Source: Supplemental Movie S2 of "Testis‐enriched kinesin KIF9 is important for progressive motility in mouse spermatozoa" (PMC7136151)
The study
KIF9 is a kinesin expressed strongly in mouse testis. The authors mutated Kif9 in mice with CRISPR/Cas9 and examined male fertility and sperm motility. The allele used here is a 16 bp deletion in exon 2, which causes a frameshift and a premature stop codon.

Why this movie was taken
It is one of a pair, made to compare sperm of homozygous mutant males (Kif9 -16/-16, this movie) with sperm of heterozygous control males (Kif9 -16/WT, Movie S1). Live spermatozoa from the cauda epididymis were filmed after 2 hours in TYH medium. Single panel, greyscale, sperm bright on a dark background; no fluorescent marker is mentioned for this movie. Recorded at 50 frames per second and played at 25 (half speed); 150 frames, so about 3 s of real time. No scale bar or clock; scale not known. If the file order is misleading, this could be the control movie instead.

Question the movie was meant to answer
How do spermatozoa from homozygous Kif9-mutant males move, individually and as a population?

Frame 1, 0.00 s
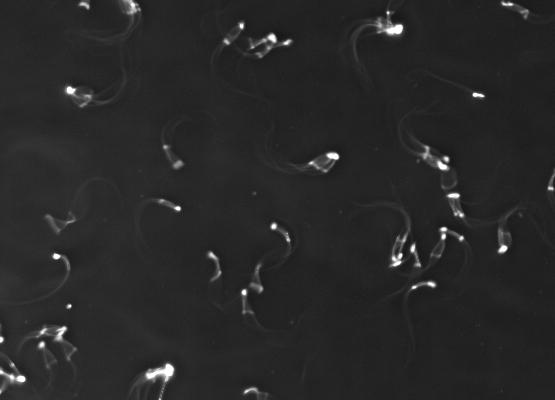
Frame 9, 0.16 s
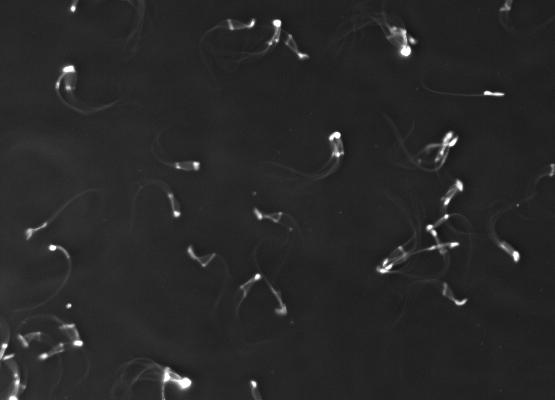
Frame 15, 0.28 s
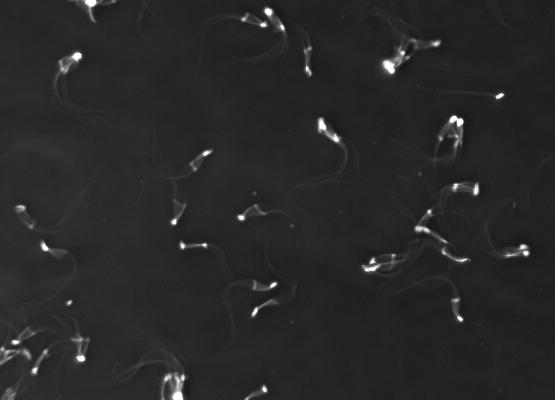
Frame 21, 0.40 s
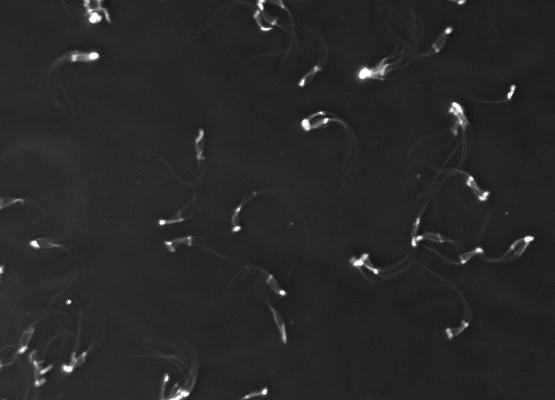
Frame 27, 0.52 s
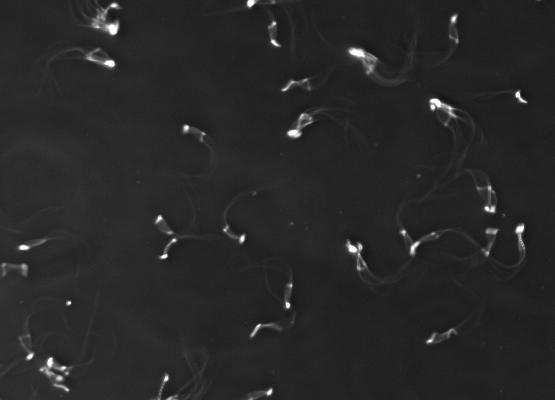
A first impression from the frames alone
Vigorous sperm circle in both directions with little net progress. Frames: nearly all cells beat, yet most lone sperm and groups turn toward the inside of their own tail arc for many beats. Clockwise and counterclockwise senses are mixed, and many cells return near their starting points. Earlier tracking gave a net-to-path ratio of about 0.2 over 1 s, against about 0.85 in the companion movie. Inference: if the genotype order is right, KIF9 loss spares beating and thrust but disturbs left-right balance, rolling, or both. Neighbours turning in opposite senses argue against fluid drift and against a single surface-imposed handedness.

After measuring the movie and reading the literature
Kif9-mutant mouse sperm swim in circles
In this movie, sperm from mice lacking the motor protein KIF9 beat steadily but go round in small circles, some clockwise and some counterclockwise; the source paper already reports the circling, and earlier work on normal sperm gives a ready explanation for the two directions.

What could not be tested comes first: there is one field per genotype, and neither rolling nor the head face that lies down could be scored. Cause and mechanism are therefore not shown by this movie.

What is seen is clear. At five time points, 16 to 22 of 18 to 24 tracked sperm or groups turn faster than 180 degrees per second, in both senses (12 clockwise and 10 counterclockwise at the first). Over 1 s, net displacement divided by path length is 0.13, against 0.78 in the heterozygous movie. The tail lies inside the turn in 14 of 15 circling tracks. Two long tracks of fourteen reverse sense, and in both the tail bend changes side. Debris moves only about 1.5 pixels in 3 s, so drift is not the cause.

Some measurements narrow the contrast. Control sperm also turn: 9 of 16 exceed the same threshold at the first time point, and over 0.3 s their paths are nearly as curved by net/path (0.91 against 0.88). What they lack is persistence: successive 0.3 s bins change sense in 27 of 48 pairs, against 5 of 132 here. Speed is slightly lower here in most windows, in line with the paper's lower VAP.

The paper reports the circling in its abstract, cites this movie, and plots circular tracks. Its 200 fps waveforms supply the likely cause: 105 of 153 mutant sperm stall toward the hook, 30 away from it, 18 not at all. Figure 4A also makes a file swap very unlikely.

The passages read do not discuss the two senses. In normal mouse sperm, non-rolling cells circle clockwise on the left cheek and counterclockwise on the right, and a roll reverses them. I infer the same rule here. Anti-hook cells may contribute to the mix. Because persistence of sense separates the movies so well, reduced rolling is a serious accompaniment, or at about 0.2 the main defect.

The first reader's interpretation is thus partly supported: disturbed left-right balance is shown by the paper; altered rolling is compatible but untested; "spares thrust" holds only roughly, given the lower speed. Circling of joined groups (12 of 14 larger-blob tracks, 0 of 8 in the control) is the only lead not found in print, and it is weak. The finding is the paper's own headline, with a known rule explaining its two directions.

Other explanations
1. Reduced rolling is the main defect, with a roughly normal asymmetric beat. About 0.2 as main cause. For: the sense-persistence contrast, and normal non-rolling sperm circle. Against: the paper's one-sided waveforms. It may also accompany the best explanation.
2. Mixed senses come mainly from pro-hook and anti-hook cells lying on the same face. About 0.1. Against: stalled cells at 105:30 predict about 78:22, and the snapshots gave 12/10, 10/10, 11/5, 10/8, 8/8. But these snapshots repeat the same cells and 11/5 fits that ratio, so a contribution is not excluded.
3. Fluid drift or surface-imposed handedness. Below 0.02: opposite senses among neighbours; debris moved about 1.5 px in 3 s.
4. Bias of tracking toward circlers. Below 0.05 as full explanation: the turning contrast remains in 0.3 s windows and in snapshots. The 1 s figures may still be inflated by it.
5. Swapped file order. Below 0.03: circling matches the mutant and open paths the heterozygote in Figure 4A.

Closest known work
PMC7136151 (opened): the same movie, result and one-sided-bend explanation; no CW/CCW count found.
PMC4354980 (opened), the nearest other paper: normal mouse sperm that do not roll circle, CW on the left cheek, CCW on the right, and a roll reverses the sense. Differs: wild type, head face scored, and a head-joined trio that swam roughly straight.
PMC9502204 (opened): restates the cheek/direction rule; no KIF9.
PMC9846173 (opened): human KIF9 loss with reduced progressive motility; the passages found give no circling and cite the mouse waveform result.
PMC12297659 (not opened; abstract only): mouse sperm central apparatus structure.
Left as new: only the CW/CCW counts, sense persistence and circling of joined groups in Kif9 mutants; all minor.

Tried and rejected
Beat frequency from head-midpiece wobble: flat spectra at 50 fps, no conclusion. Direct roll rate and hook side: not scored, because the head is a few pixels and motion-blurred; sense changes were used as a proxy. Head-frame averages for the companion were too cluttered for a mean tail shape. "Preserved path speed" and "debris stays still" in my first draft were too strong and are corrected. Pooled track counts of CW and CCW were replaced by snapshots because of fragments.

